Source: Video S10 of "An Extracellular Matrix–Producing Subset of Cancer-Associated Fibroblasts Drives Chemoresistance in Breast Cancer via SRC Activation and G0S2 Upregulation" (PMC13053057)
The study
The authors culture human triple-negative breast cancer cell lines in a 3D collagen gel inside a microfluidic chip ("tumor-on-chip"), alone or with primary fibroblasts from patients' breast tumours (ECM-myCAFs, an extracellular matrix-producing subset of cancer-associated fibroblasts), and film them with or without chemotherapy.

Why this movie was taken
It is one of a set comparing MDA-MB-436 cancer cells alone or with ECM-myCAFs, untreated or drug-treated. This one is the co-culture with 2 µM doxorubicin, added with the imaging medium just before filming. About 3.5 cancer cells were seeded per fibroblast. Grey is transmitted light. Red is CellTrace Yellow, loaded into the cancer cells beforehand; fibroblasts are unstained. Green, where seen, is a caspase-3/7 reporter that marks apoptotic cells of either type. Single panel, 5× objective, 72 h in total. Images were acquired every 30 min; the file has 73 frames, so probably about 1 h per frame (not stated). No clock is printed. Scale bar 100 µm.

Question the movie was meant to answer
What happens to the cancer cells and the fibroblasts over 72 h of culture together in doxorubicin?

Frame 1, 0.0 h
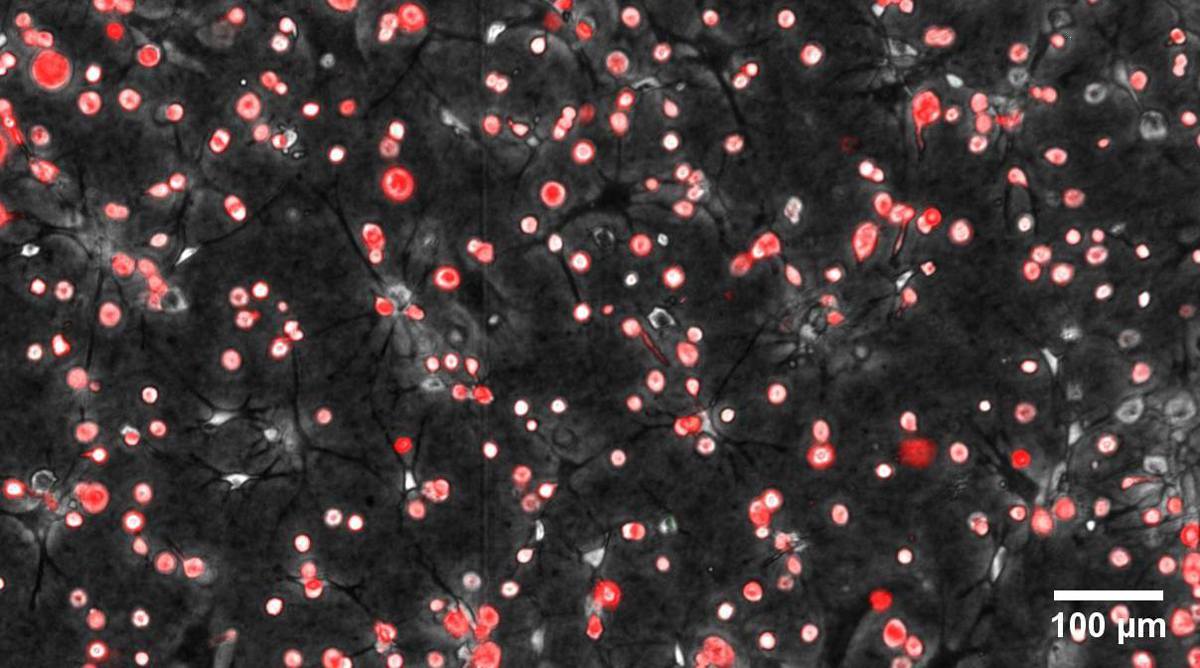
Two human cell populations share a collagen gel here: MDA-MB-436 breast cancer cells, marked by CellTrace, and unstained ECM-myCAFs from patient tumours. Fibroblasts of this type normally grip collagen through integrins, pull on it with actomyosin and deposit more matrix, and they can shield or restrain neighbouring cancer cells by contact and secreted factors. Doxorubicin intercalates into DNA and traps topoisomerase II, leaving double-strand breaks. MDA-MB-436 cells are known to carry defective BRCA1, so they should repair these breaks poorly. The test is whether they die, when, and whether the fibroblasts survive the same dose.

The drug has only just arrived, and the culture looks essentially undamaged. Most cancer cells are compact, rounded and smooth-edged, scattered singly or in pairs, though a few are elongated; some much larger ones are possibly polyploid. The fibroblasts are already spread, sending long, branching processes through the gel, so they had attached before filming. Small groups of cancer cells sit against several fibroblast bodies, which suggests early contact, though chance seeding could explain some of it. Caspase-3/7 signal is virtually absent, as expected before damage has been converted into apoptosis. A few unlabelled, grainy round cells may be unspread fibroblasts, poorly loaded cancer cells or cells already dying.

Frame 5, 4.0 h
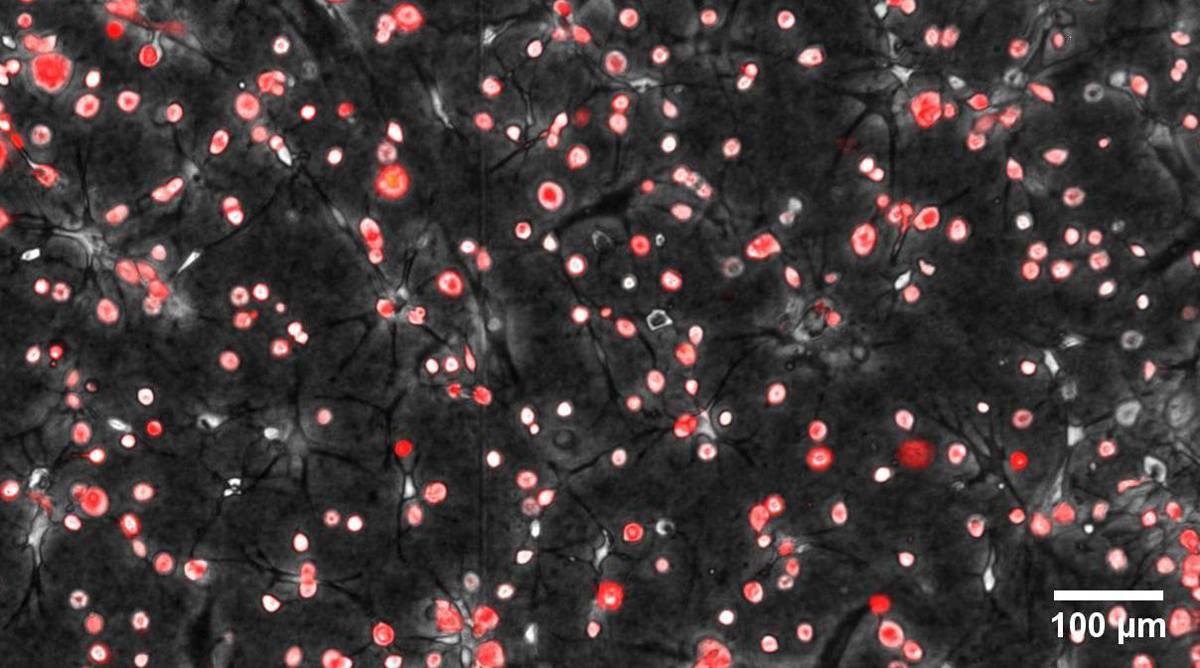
The fibroblasts are actively reshaping while most cancer cells barely move, so four hours of doxorubicin has not stopped the stromal cytoskeleton. Several fibroblasts extend and redirect their processes, and in the centre-left a long spindle-shaped body comes into view between cancer cells from 2 h onward. Such movement relies on existing actin, myosin and integrins, so it can probably continue even with DNA damage accumulating. One cancer cell beside that spindle stretches from a teardrop into a narrow shape, either by its own migration or because the fibroblast deforms it or the local collagen.

The first clear death signal is in a very large cancer cell: its outline roughens and caspase-3/7 signal appears over its CellTrace by 4 h. A cancer cell touching a star-shaped fibroblast becomes lobed from 3 h without clear caspase signal, possibly early blebbing. These isolated events may reflect unusually vulnerable or already stressed cells; most cancer cells remain intact, consistent with a lag between DNA damage and apoptosis.

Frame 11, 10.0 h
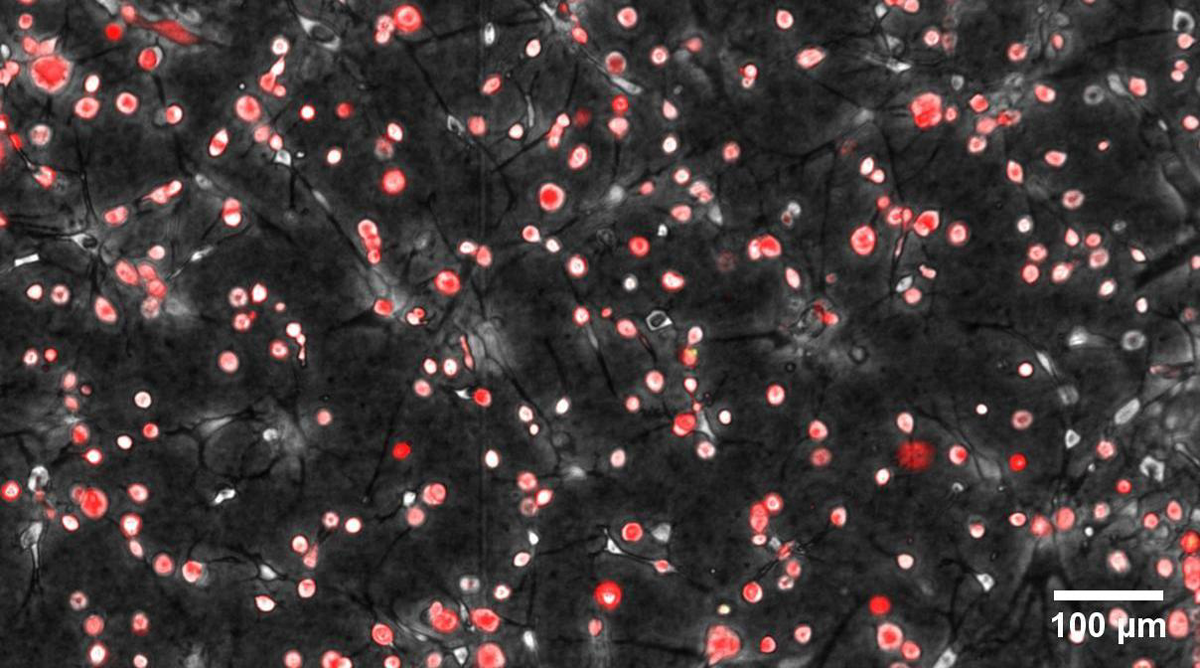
Apoptosis begins to run its course in a few cancer cells, while most stay rounded and intact 10 h into doxorubicin. The very large cancer cell that was caspase-positive at 4 h contracts to a smaller, smoother body, and its caspase-3/7 signal fades by about 7 h. The reporter may have leaked from a dying cell; recovery is less likely, but the fading alone cannot exclude it. Another cancer cell, above the compact fibroblast right of centre, is clearly caspase-positive from 5 h and shrunken by 10 h. The lobed cell beside the star-shaped fibroblast keeps its shape without clear caspase signal, weakening the idea that it was blebbing into apoptosis.

The fibroblasts remain motile: the long central spindle gives way to a broader, fan-like body, and a neighbour loses its broad dark outline between 9 and 10 h, by retracting or changing depth. One cancer cell extends a thin tail around 6–9 h, perhaps along a fibroblast process. Doxorubicin has therefore not broadly stopped stromal movement.

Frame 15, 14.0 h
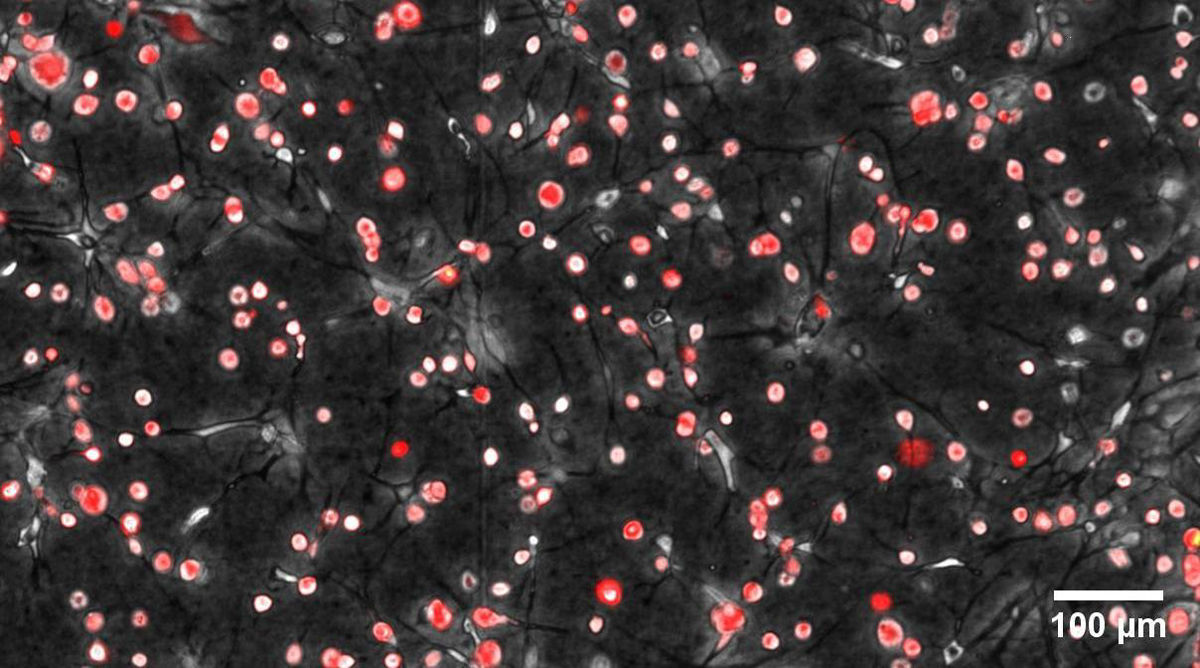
The fibroblasts are still migrating vigorously at 14 h of doxorubicin. Below the centre, one elongates, passes over or alongside a CellTrace-labelled cell at about 12 h, then continues to a large cancer cell, covering roughly 100 µm in four hours. The cell it passes is stretched during contact, then rounds up and stays behind, so the deformation was probably imposed by the fibroblast or by collagen it pulled. Another fibroblast leaves its cancer-cell neighbours between 13 and 14 h as a long spindle. These contacts are therefore transient, and adhesion turnover and actomyosin contraction probably remain functional.

Apoptosis stays sporadic. A cancer cell beside the broad central fibroblasts looks intact until 13 h, then is smaller and caspase-3/7-positive at 14 h. The earlier positive cell above the compact fibroblast loses its signal by 11 h, so few positives at one moment can underestimate total deaths. Another cancer cell darkens and condenses around 12 h without visible caspase signal; it may be dying, but its fate is uncertain.

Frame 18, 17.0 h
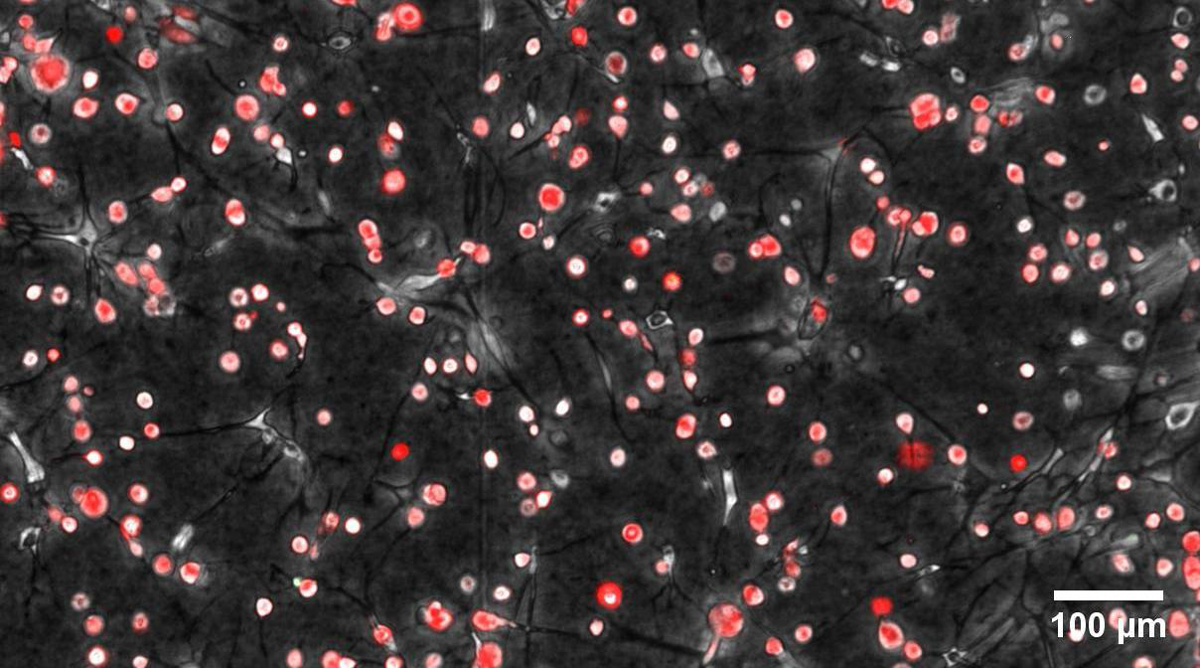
Fibroblasts are still remodelling at 17 h, but two unlabelled cells with fibroblast-like shapes now enter apoptosis. In the stroma-rich area at the right edge, a broad, spread fibroblast draws in to a compact wedge at 14 h and gains weak caspase-3/7 signal by 17 h. At the lower left, a thin unlabelled body next to a cancer cell collapses between 16 and 17 h into a small caspase-positive bead, while the cancer cell it touches stays round and negative. Both are probably fibroblasts dying, so retraction can be an early step toward death, though it need not be.

Other fibroblasts change shape without that signal. A broad one at the right edge pulls in between 15 and 16 h to an angular body with a bright rim, more likely retracting its adhesions than dying at this point. Just above, a narrow one shortens at 15 h, then spreads sideways by 17 h, and on the left another withdraws a thick arm.

Most cancer cells stay in place and intact. The caspase signals seen at 14 h beside the central fibroblasts and at the right edge fade, while a cancer cell right of centre becomes positive at 16–17 h.

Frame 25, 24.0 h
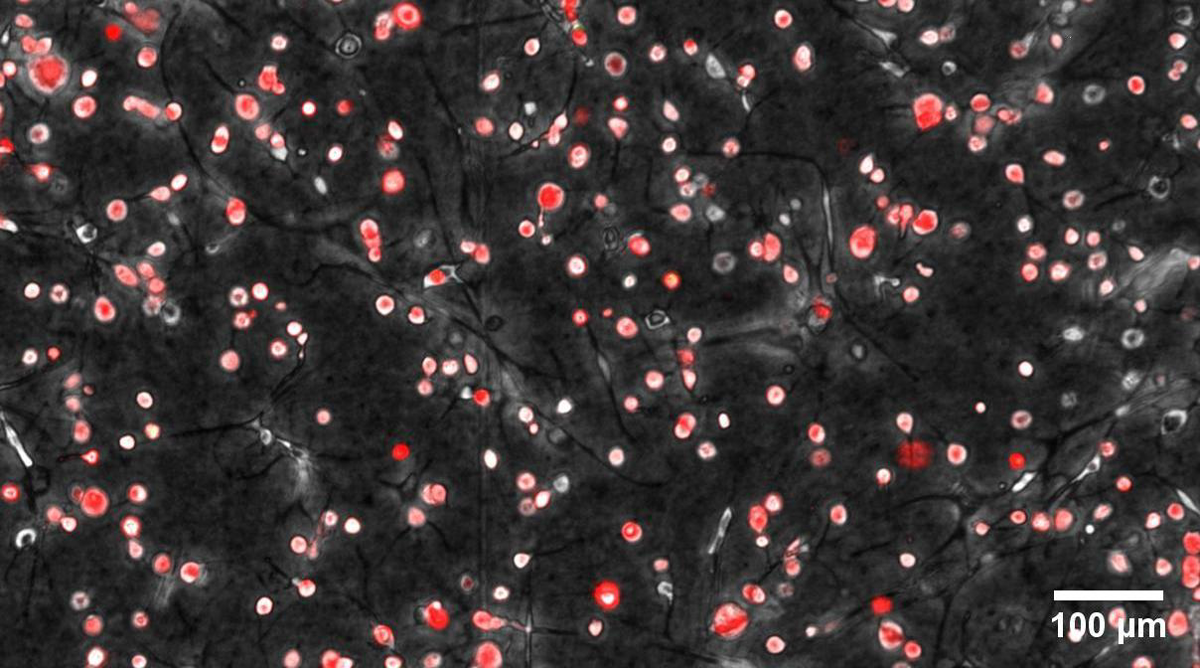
The fibroblasts keep exploring and pulling on their surroundings at 24 h of doxorubicin, but some lose their spread form and at least one has probably died. The right-edge fibroblast that drew in at 14 h strengthens in caspase-3/7 signal until 20 h, then loses it at 21 h and remains as a faint ghost. At the left, the star-shaped fibroblast withdraws its arms between 19 and 22 h and becomes a round, bright-rimmed body without caspase signal. It has probably let go of the collagen; early injury or rounding for division remain possible. Among the active ones, the central fibroblast narrows into a spindle with a long process between cancer cells, and another extends an arm to a cancer cell at 19–20 h, then withdraws it by 22 h.

A third fibroblast draws in and curls around a cancer cell by 22–24 h. This is probably the cell that was caspase-positive at 14 h, so the fibroblast may be gripping a cell already in trouble; overlap in depth is possible and engulfment is not shown.

Most cancer cells stay in place and intact. The one right of centre has been caspase-positive since 17 h, so the signal is not always brief, and one at lower left turns positive at 24 h. In the mixed group at the top, an unlabelled body is strongly positive at 22–23 h and weaker by 24 h. Widespread apoptosis has not begun.

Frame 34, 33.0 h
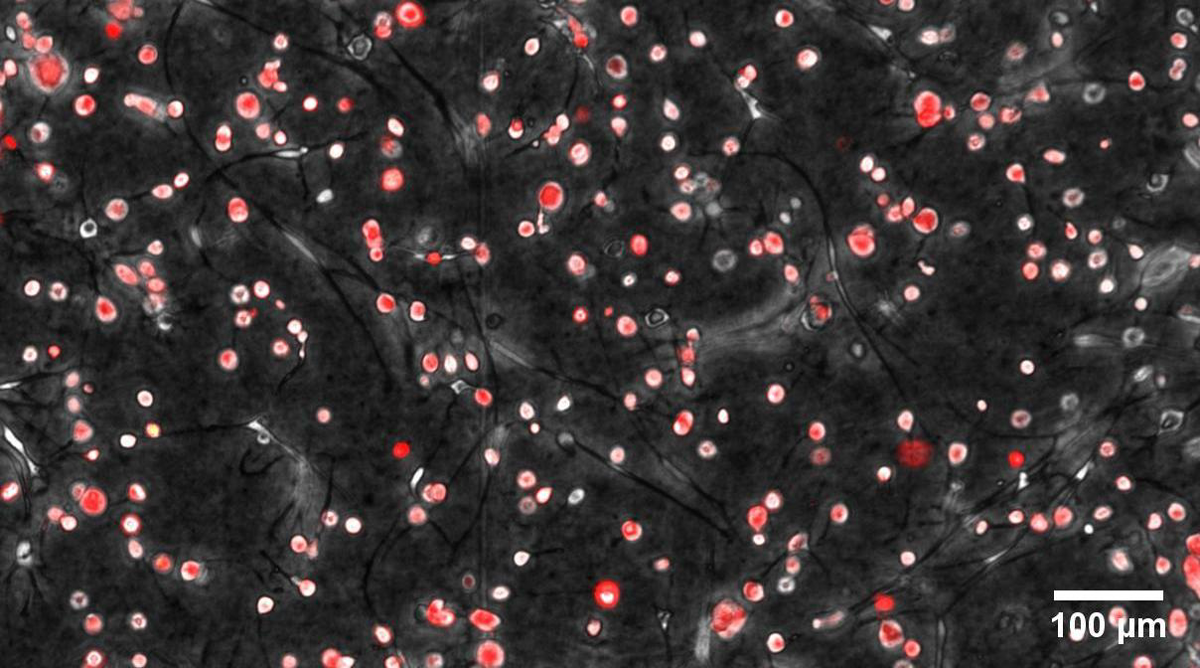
Doxorubicin-treated fibroblasts still migrate at 33 h, while cancer cells die one at a time. Near the centre, a slender fibroblast glides roughly 100 µm through the gel, and from about 30 h it lies alongside another fibroblast's long process; it may be following that process or collagen the neighbour has aligned. The fibroblast below them slides to a very large cancer cell. At the lower left edge, a compact fibroblast has processes again, so rounding can be reversible.

Two cancer cells complete an apoptotic sequence. The one right of centre, positive since 17 h, is smaller and negative by 27 h. The one cupped by an angular fibroblast is caspase-3/7-positive until about 30 h and shrinks as that fibroblast stretches into a thin spindle around it. It is probably the cell first positive at 14 h, before the fibroblast closed on it, so contact neither prevented this death nor obviously started it. By 33 h its compact CellTrace-labelled body lies within the outline of the spindle, held on its surface or inside it.

The small lower-left cell stays positive throughout, a tailed cancer cell at the left edge is positive at 28–30 h, and a further lower-left cell turns positive at 33 h. Most other cancer cells persist without obvious expansion; this fits arrest, but DNA-damage signalling is not measured.

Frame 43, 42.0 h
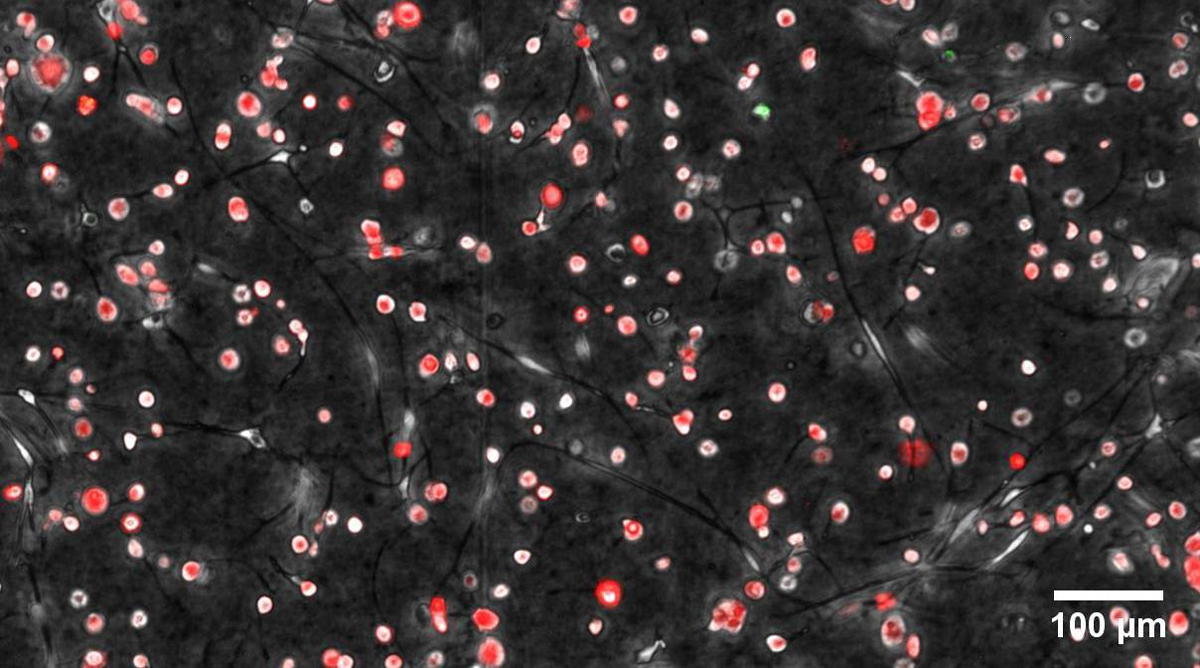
A migrating fibroblast switches from spread to apoptotic within about an hour. Near the top, a slender fibroblast is still stretched out at 38 h; at 39 h its place is taken by a compact unlabelled body with faint caspase-3/7 signal, which brightens to a peak at 42 h. Loss of adhesion and caspase activation therefore nearly coincide here. Another unlabelled body, at upper right and already grainy and hollow-looking before 35 h, stays positive from then on; its type is uncertain.

Cancer cells also die. At upper left, a smooth round cell loses its rim at 39 h, becomes lobed at 40 h and is caspase-positive from 41 h, the membrane blebbing expected of apoptosis. A labelled cell near the top is positive at 39–40 h, then negative with much weaker CellTrace, as expected if its membrane has become leaky. One at lower left, positive from 33 h, is shrunken and pale, and the long-positive lower-left cell fades by 42 h. A large cancer cell right of centre turns irregular at 41 h without clear signal, so it may be starting to die.

Other fibroblasts keep migrating. One moves about 80 µm along its long process, another still carries the shrunken apoptotic cancer cell along its body, and spindles at lower right form a longer aligned band, probably following collagen they have tensioned. Most cancer cells persist without obvious expansion.

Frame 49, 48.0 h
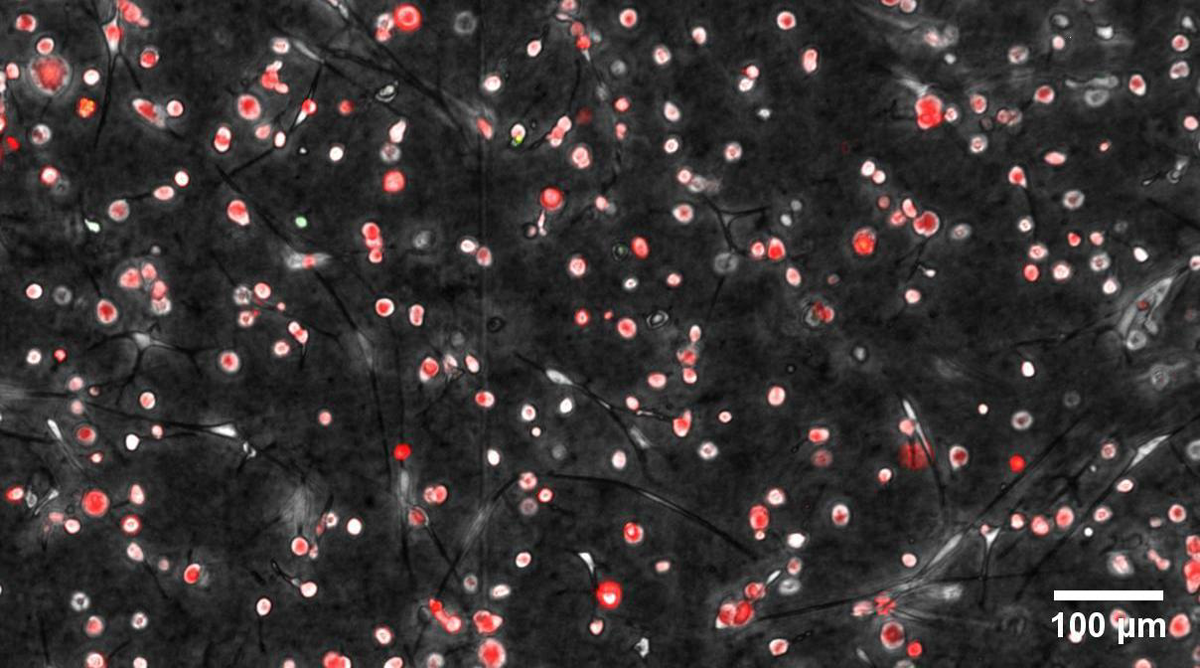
Two fibroblasts that lost their spread form a day earlier now activate caspase-3/7. On the left, the round body left by the star-shaped fibroblast, compact since about 22 h, is positive from 43 h and collapses to a small dense body by 47–48 h. Nearby, a former spindle that became a smooth oval by about 22 h, then hollow and grainy, switches on at 47 h as it condenses. Both stayed compact and caspase-negative for more than 20 h first, as expected if detachment or slow drug injury comes long before the death programme. Rounding is not always fatal: beneath a left-hand cluster, a compact fibroblast regrows long arms.

Another fibroblast passes a stack of cancer cells and glides some 60–80 µm with CellTrace-positive material along its body. This is very probably the shrunken cancer cell that was caspase-positive until 30 h and has travelled with this fibroblast since. It may be stuck to the surface or engulfed, which these images cannot separate.

The fibroblast that was bright near the top at 42 h loses its signal by 43–44 h, leaving a small remnant, and the upper-right unlabelled body does the same by 45 h. Among cancer cells, the lobed one at upper left stays positive, the large irregular one right of centre becomes weakly positive from about 43 h, and one above the left-hand cluster shrinks abruptly at 47 h, so it has probably died. Most others persist without obvious expansion.

